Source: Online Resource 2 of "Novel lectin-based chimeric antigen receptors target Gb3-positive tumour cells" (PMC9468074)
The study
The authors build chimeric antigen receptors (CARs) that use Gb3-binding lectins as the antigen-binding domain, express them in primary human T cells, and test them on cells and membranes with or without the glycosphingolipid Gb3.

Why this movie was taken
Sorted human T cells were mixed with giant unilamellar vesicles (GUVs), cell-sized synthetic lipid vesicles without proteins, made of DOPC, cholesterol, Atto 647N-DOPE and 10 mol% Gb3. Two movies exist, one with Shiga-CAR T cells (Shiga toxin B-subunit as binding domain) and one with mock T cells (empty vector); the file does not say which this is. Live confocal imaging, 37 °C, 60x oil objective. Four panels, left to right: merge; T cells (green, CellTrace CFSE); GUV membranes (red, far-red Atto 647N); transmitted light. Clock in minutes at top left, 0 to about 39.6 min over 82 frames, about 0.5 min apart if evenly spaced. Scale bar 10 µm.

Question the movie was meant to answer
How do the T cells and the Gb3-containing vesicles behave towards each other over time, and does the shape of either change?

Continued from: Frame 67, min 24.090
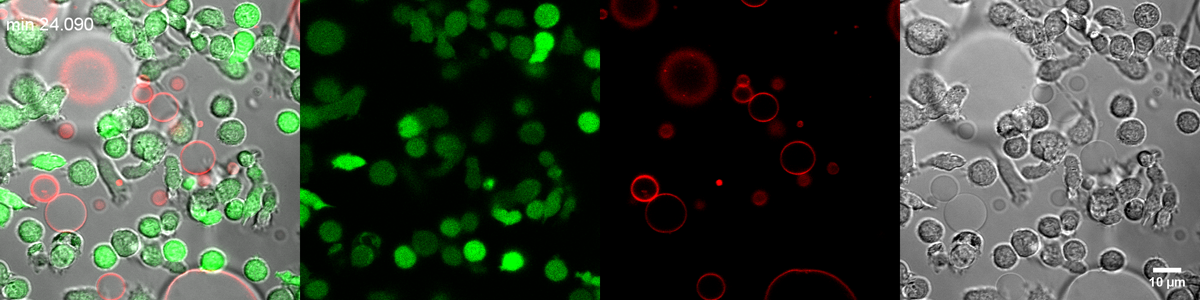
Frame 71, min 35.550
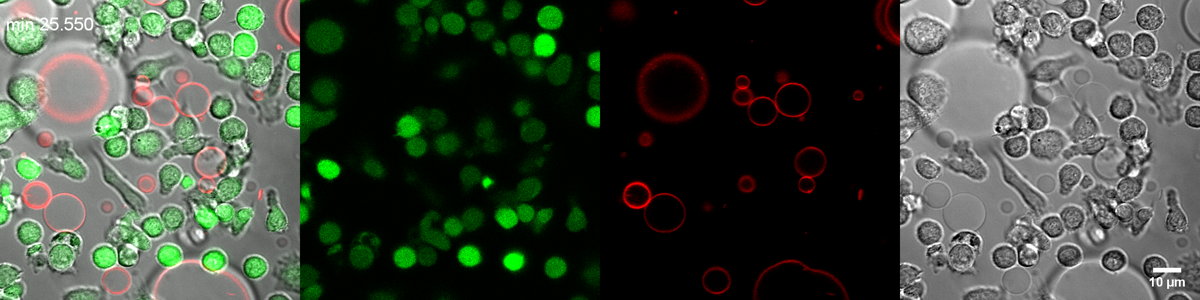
The strongly labelled T cell that had left the lower vesicle returns to its rim, restoring the paired contact. Between 24.46 and 25.55 min on the frame's clock the gap closes from about 3 µm to none, while its partner never leaves the membrane. The arc beneath the right-hand cell is notched by 1.4-2.1 µm throughout, without the weakly labelled cell squeezed between them. Seated cells can thus dent the membrane unaided, by pressing or adhering; neither is wrapped and no clear Atto enrichment forms.

On the right, one small vesicle rests on a cell's narrow end at 24.46 and 24.82 min, then is left behind, out of focus, as that cell moves away. Another becomes uneven beside a neighbour's tapered tail and by 25.19 min is a flattened Atto-bright strip about 4 µm long. At 25.55 min the strip is still flattened but a gap separates it from the tail. Adhesion, squeezing or rupture could explain this; the loss of close contact argues against firm capture.

The upper vesicle's ring widens to about 27 µm and then begins to narrow, as if it settles and lifts again. Another vesicle enters focus beside the chain, still circular.

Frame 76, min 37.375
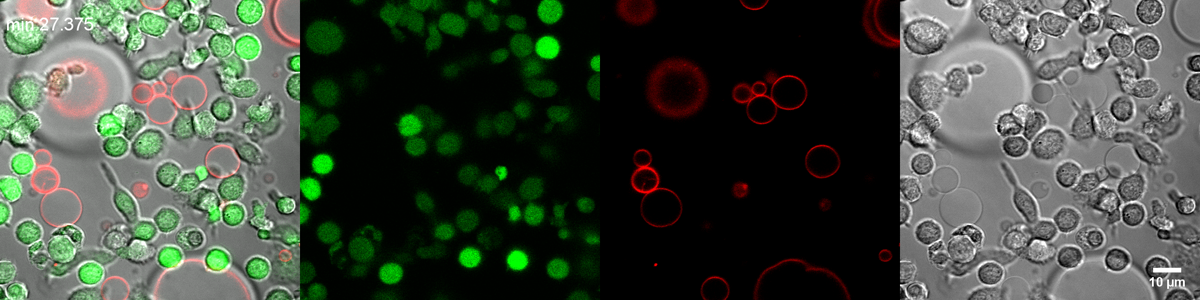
A T cell now crawls across the footprint of the upper large vesicle, most likely beneath it, and the vesicle is probably lifted again. At 25.9 min on the frame's clock, the cell is at the vesicle's upper-right edge. By 27.38 min it has travelled about 15 µm inward with a spiky front and trailing extension, while the Atto ring narrows from about 25 to 20 µm, with a dent of 1-1.5 µm at its edge beside the cell. Little CFSE is visible in the cell, perhaps because it lies below focus. Its reddish look in the merge is probably overlapping vesicle signal, not bound membrane, because the Atto channel alone shows no patch of the cell's shape.

The flattened membrane strip near the right-hand cell's tail fades to a small spot by 26.6 min and is not visible afterwards, as that cell spreads and then rounds.

The two strongly labelled cells stay seated on the lower vesicle, each in a shallow dent and unwrapped. A small vesicle among the right-hand cells blurs into a disc, then returns as a ring, indicating focal movement rather than uptake. Gb3 binding remains undecided.

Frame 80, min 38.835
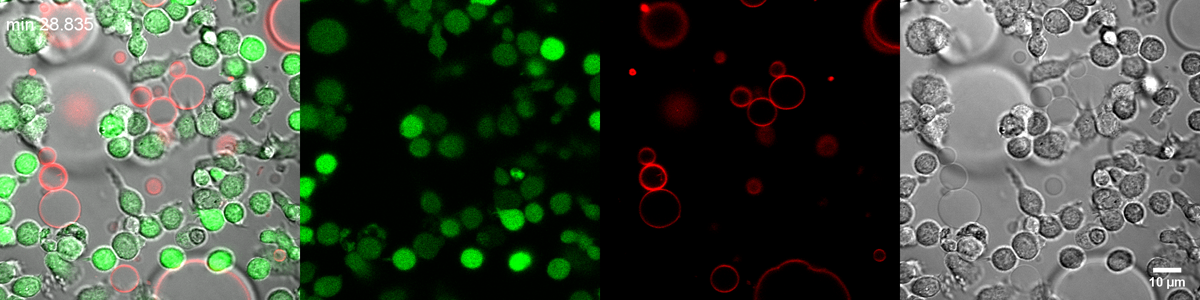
Crawling T cells are probably lifting another vesicle. On the right, a roughly 12 µm vesicle stays circular while its Atto ring thickens, narrows and blurs into a disc between 27.4 and 28.5 min (frame's clock). Over that time one cell's tail moves across its edge and another cell's spiky margin spreads beside it. Upward displacement explains this better than uptake, since no membrane wraps around it, and needs no Gb3 binding.

The upper large vesicle also appears higher, its Atto ring filling and dimming to a small patch, yet the cell across its footprint withdraws toward its neighbour by 28.1 min. My earlier attribution of the lifting to that cell therefore weakens; cells spreading at its left edge may contribute.

An Atto-labelled membrane wedged among three T cells changes from patch to thin line and back, probably squeezed between them. A flattened, bright cap touches one of these cells at 28.47 min but is gone 22 s later, arguing against firm capture. The lower vesicle remains uneven but unwrapped, so the cells' identity stays undecided.

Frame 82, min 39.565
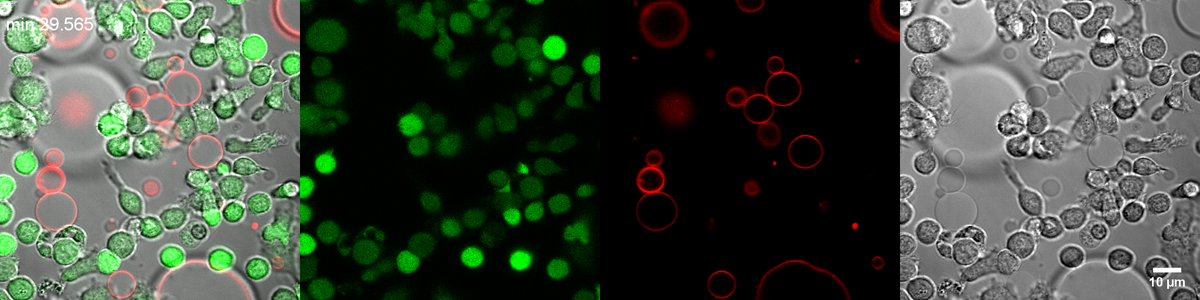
The T cells release the right-hand vesicle, which supports lifting over uptake. The roughly 12 µm vesicle is still a blurred disc at 29.2 min on the frame's clock, with a T cell against it. By 29.57 min that cell has stretched away behind a spiky front, and the Atto ring is sharp, circular and unwrapped, so the vesicle probably sank back once its support left. Nearby, a strongly CFSE-labelled cell elongates, then narrows at mid-length as it apparently squeezes between neighbours.

The lower vesicle's dents become shallower, under 1 µm, but the arc is still flattened under both bright cells, which have not left it. The contact is stable without progressing to engulfment. The upper vesicle remains above focus. Above it, a large vesicle is coming into focus against the spiky cell that settled early in the gap between the upper vesicles.

The frame's clock ends at 29.57 min, so the later labels run 10 min ahead. Crawling cells dent and displace vesicles briefly, whereas a few cells stay on them and keep them slightly flattened. The second behaviour fits adhesion, which Gb3-binding cells would provide, but no Atto enrichment confirms it and mock cells cannot be excluded.

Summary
T cells crawl by actin protrusion and myosin contraction, whereas the protein-free vesicles respond passively through membrane tension. Settling continued throughout, raising the CFSE-covered area from about 12% to 31%, and many cells cycled between round, spindle and ruffled shapes. Two behaviours at vesicles emerged. Crawling cells dented them briefly: the lower vesicle at 8.03 min (recovered by 8.76) and 9.49 min, and the upper one near 17.5 min. A few cells instead stayed. One strongly labelled cell kept contact with the lower rim from about 10.2 min to the end, and a second from about 12 min, apart from a gap of about 1 min near 24. The first made a notch at 12.4-13.5 min and a 4 µm inward funnel at 15.7 min; later both sat over shallow dents. A spiky cell beside the upper vesicle from the start dented it by 1-1.5 µm from about 17 to 20 min. Its Atto ring narrowed from 31 µm and ended as a dim patch inside a persistent transmitted outline, probably because the vesicle rose above focus. No vesicle was visibly engulfed.

The frame's clock runs evenly at 0.365 min per frame and ends at 29.565 min, so labels from 35.55 min onward are 10 min too high.

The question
The movie answers the question partly. T cells changed shape both at and away from vesicles, so their reshaping cannot be attributed to Gb3. Vesicle shape did change: dents made by passing cells relaxed within tens of seconds, but those under seated cells lasted minutes, and the lower vesicle was still flattened under both bright cells at 29.565 min. Most smaller vesicles stayed circular. Lasting contact with denting fits adhesion as well as crowding, and there is no wrapping or clear Atto enrichment beyond the brief clump in the funnel at 15.7 min. In the companion movie, a similar 29-30 µm vesicle stays within about 0.6 µm of a circle until at least 28.5 min, even though a round cell rests at its rim for the first 12 min or so. That leans toward Gb3 binding here, but fewer cells touch that vesicle, its tension may differ, and each condition is a single field. The cells' identity remains open without the file label.

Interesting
The central T-cell group persists from the first to the last frame amid motile neighbours, and a small vesicle stays wedged among its cells from 9.5 min until at least 15.7 min. Activated T cells elsewhere aggregate through LFA-1 and ICAM-1 (PMC6143661), which may apply here. I am confident of the group's persistence, not its mechanism; blocking LFA-1 would test it.

The funnel at 15.7 min follows a pointed cell protrusion. Shiga toxin clusters Gb3 and favours inward curvature (PMC8350385), so a lectin could assist, but actin pushing suffices and Atto-labelled threads were already inside this vesicle. Labelling Gb3 or the lectin, with Arp2/3 inhibition, would separate these.

Several large vesicles leave focus while neighbours stay sharp: the far-left one near 15 min and the upper one from about 21 min. Cells may lift them by crawling beneath, without specific binding. I am moderately sure they rose; z-stacks would test it.

Vesicles touch one another in groups, some already around the lower vesicle at 0 min, so cells did not cause all of it. Later chains could come from crowding; lectin bridging, seen when multivalent lectins crosslink glycan-bearing vesicles (PMC5792463), is speculative here. Gb3-free and cell-free controls would tell.

